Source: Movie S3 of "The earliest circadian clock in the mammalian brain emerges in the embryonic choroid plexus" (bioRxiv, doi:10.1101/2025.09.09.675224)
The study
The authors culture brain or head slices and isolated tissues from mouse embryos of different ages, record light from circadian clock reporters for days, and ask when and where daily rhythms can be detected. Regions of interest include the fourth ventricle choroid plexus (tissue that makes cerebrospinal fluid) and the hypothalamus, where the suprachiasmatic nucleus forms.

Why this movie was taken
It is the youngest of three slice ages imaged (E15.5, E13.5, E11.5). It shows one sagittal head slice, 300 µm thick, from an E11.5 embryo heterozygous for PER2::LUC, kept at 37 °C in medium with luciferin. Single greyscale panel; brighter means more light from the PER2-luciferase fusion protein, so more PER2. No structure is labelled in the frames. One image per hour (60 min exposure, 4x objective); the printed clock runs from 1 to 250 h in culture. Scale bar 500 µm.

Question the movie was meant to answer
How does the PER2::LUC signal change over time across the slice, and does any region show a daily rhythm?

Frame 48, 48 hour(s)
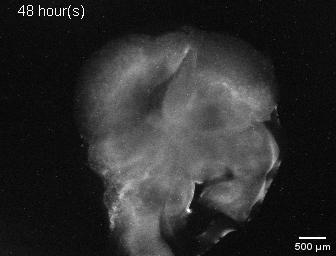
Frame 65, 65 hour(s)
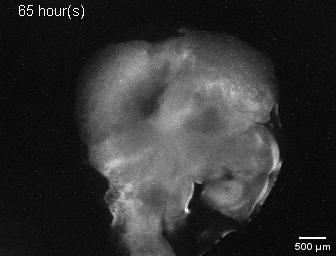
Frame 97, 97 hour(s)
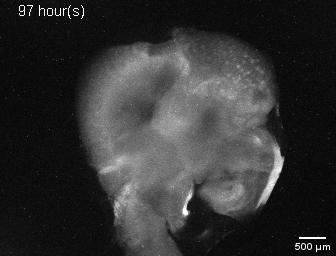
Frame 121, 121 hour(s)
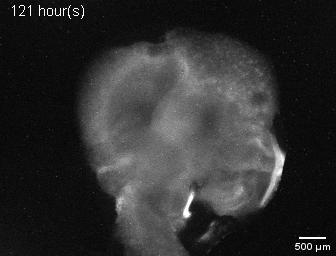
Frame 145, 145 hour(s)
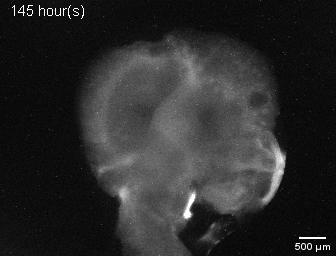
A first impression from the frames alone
Diffuse forebrain band breaks into a field of separate, roughly evenly spaced PER2::LUC spots that later dissolve. Seen: from about 66-70 h the band resolves into spots of about 50 µm that spread toward the outer surface, are clear at 79-107 h and fade by 145 h. No other brain wall does this. Inference: this could be neural progenitors forming rosettes or neuronal aggregates after losing wall architecture. Another possibility is a self-organised pattern in overlying skin or mesenchyme, since the elapsed time brings the tissue to about E14.5 if development continued, when primary hair placodes and dermal condensates form in vivo. The background does not predict it.

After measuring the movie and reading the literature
Glowing spots appear over cultured embryonic mouse forebrain
In cultured head slices from two mouse embryos of different ages, a few dozen bright dots of a clock-protein reporter appear over the front of the brain after two to three days and later fade; they may be early hair-follicle clusters in overlying skin or clumps of brain cells, but the movies cannot say which.

What the spots are was not tested and cannot be from these movies: there is no depth, no stain and no constitutive reporter. The one available test of a periodic pattern, regular spacing, came out negative: neighbours about 120-130 µm apart are no more even than randomly placed spots seen through the same detector.

What is seen is solid but small in number. In 2 of 2 head slices, one E11.5 and one E13.5, a field of PER2::LUC spots appears over the anterior forebrain and later fades. At E11.5 detected spots rise from 8 at 50 h to 37 at 90 h and drop to 16 at 145 h, while the midbrain box holds 0-5. The spots brighten while their surroundings stay almost level, measure roughly 50-100 µm and last a median of 61 h. At E13.5 the count rises from 7 at 25 h to 21 at 50 h and is back to 7 at 90 h. Spots do not cycle daily. The outer spots tend to come later, though one of two measures shows no such trend, and none migrates outward.

The E15.5 brain slice lacks the field, but is older and cut differently. The isolated choroid plexus has constant granular texture, with no rise and fall, so it is not a clean negative.

Timing gives a hint. The fields fade to half at nominal E17.0-17.5 and E16.8-17.1, although 54-59 h apart in culture time. Their onsets agree less well: E14.3-14.7 against E15.2. With one slice per age this is suggestive only.

My leading reading, at about 40%, is condensations in skin or mesenchyme over the forebrain, such as hair placodes with dermal condensates. Placodes average about 50 µm, skin explants form them in culture, and condensates pack cells nearly twice as densely, so extra light need not mean more PER2 per cell. Against it: the spots fade, are not demonstrably periodic, and are missing over the midbrain. Neural rosettes or aggregates in the forebrain wall, about 33%, fit the confinement to one vesicle. Degeneration, vascular or immune clusters and focus change remain.

The passages found in the paper do not mention the spots. Fig. 1 and Fig. S4 do not show them; an unlabelled patch in the Fig. 1E power map lies at the field's edge. The nearest opened work is the skin-explant study PMC5507405; what remains new is only a transient PER2::LUC spot field in two cultured head slices. It is a modest side observation.

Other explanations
Neural rosettes or neuronal aggregates in the forebrain wall, about 33%. For: the field is confined to one brain vesicle in both slices and in S3 begins at the bright inner arc. Against: S2 spots lie at the outermost rim; the S1 cortical wall has none, though that wall is older and cut edge-on; onset differs by 26-35 h of culture.

Other mesenchymal, meningeal or vascular clusters, macrophages or degeneration, about 20%. For: a dark hole grows beside the field at (263,98); fading. Against: slow smooth brightening, median lifetime 61 h, little movement.

Optical or camera effect, about 7%. Against: hot pixels removed, spots drift, growth is local and absolute. Tissue flattening that brings existing clusters into focus is not excluded without z-data.

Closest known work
Nearest opened: PMC5507405 (passages). Placodes and then dermal condensates form in E13.5 dorsal skin explants in culture. Same: a field of foci appearing in explants. Differs: dorsal skin, Wnt reporter, identity proven. Left as new here: a transient PER2::LUC spot field over the forebrain in 2 head slices, identity unknown.
PMC6107334 (passages): dermal condensates, nearly twofold cell density, E13.75-14.5. Differs: no PER2, not head.
PMC13398818 (passages): placode size about 50 µm. Same: size only.
PMC2705795 (passages): Per2 and other clock genes vary with the postnatal hair cycle; whole-skin PER2 protein unchanged. Differs: postnatal, no spots.
PMC12724711 (passages): fetoplacental PER2::LUC in utero; no such spots in the passages returned.
PMC3651093, PMC7604626 (search results only, not opened): neural rosettes / telencephalic wall integrity; no PER2::LUC link seen.

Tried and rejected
Regular spacing: a simple hard-core null suggested mild regularity; nulls passed through the same detector removed it. One run of that null returned no output and was repeated smaller. Daily rhythm of spots: none. Hot pixels: rejected. Outward migration: rejected, drift is the other way. Radial spread: one measure positive, one null. Odd/even agreement: not used, fixed-pattern bias. S4 as a clean negative: withdrawn, because the detector finds constant texture there. Searches for PER2::LUC in embryonic skin or forebrain clusters gave no match, in open PMC titles and abstracts only.

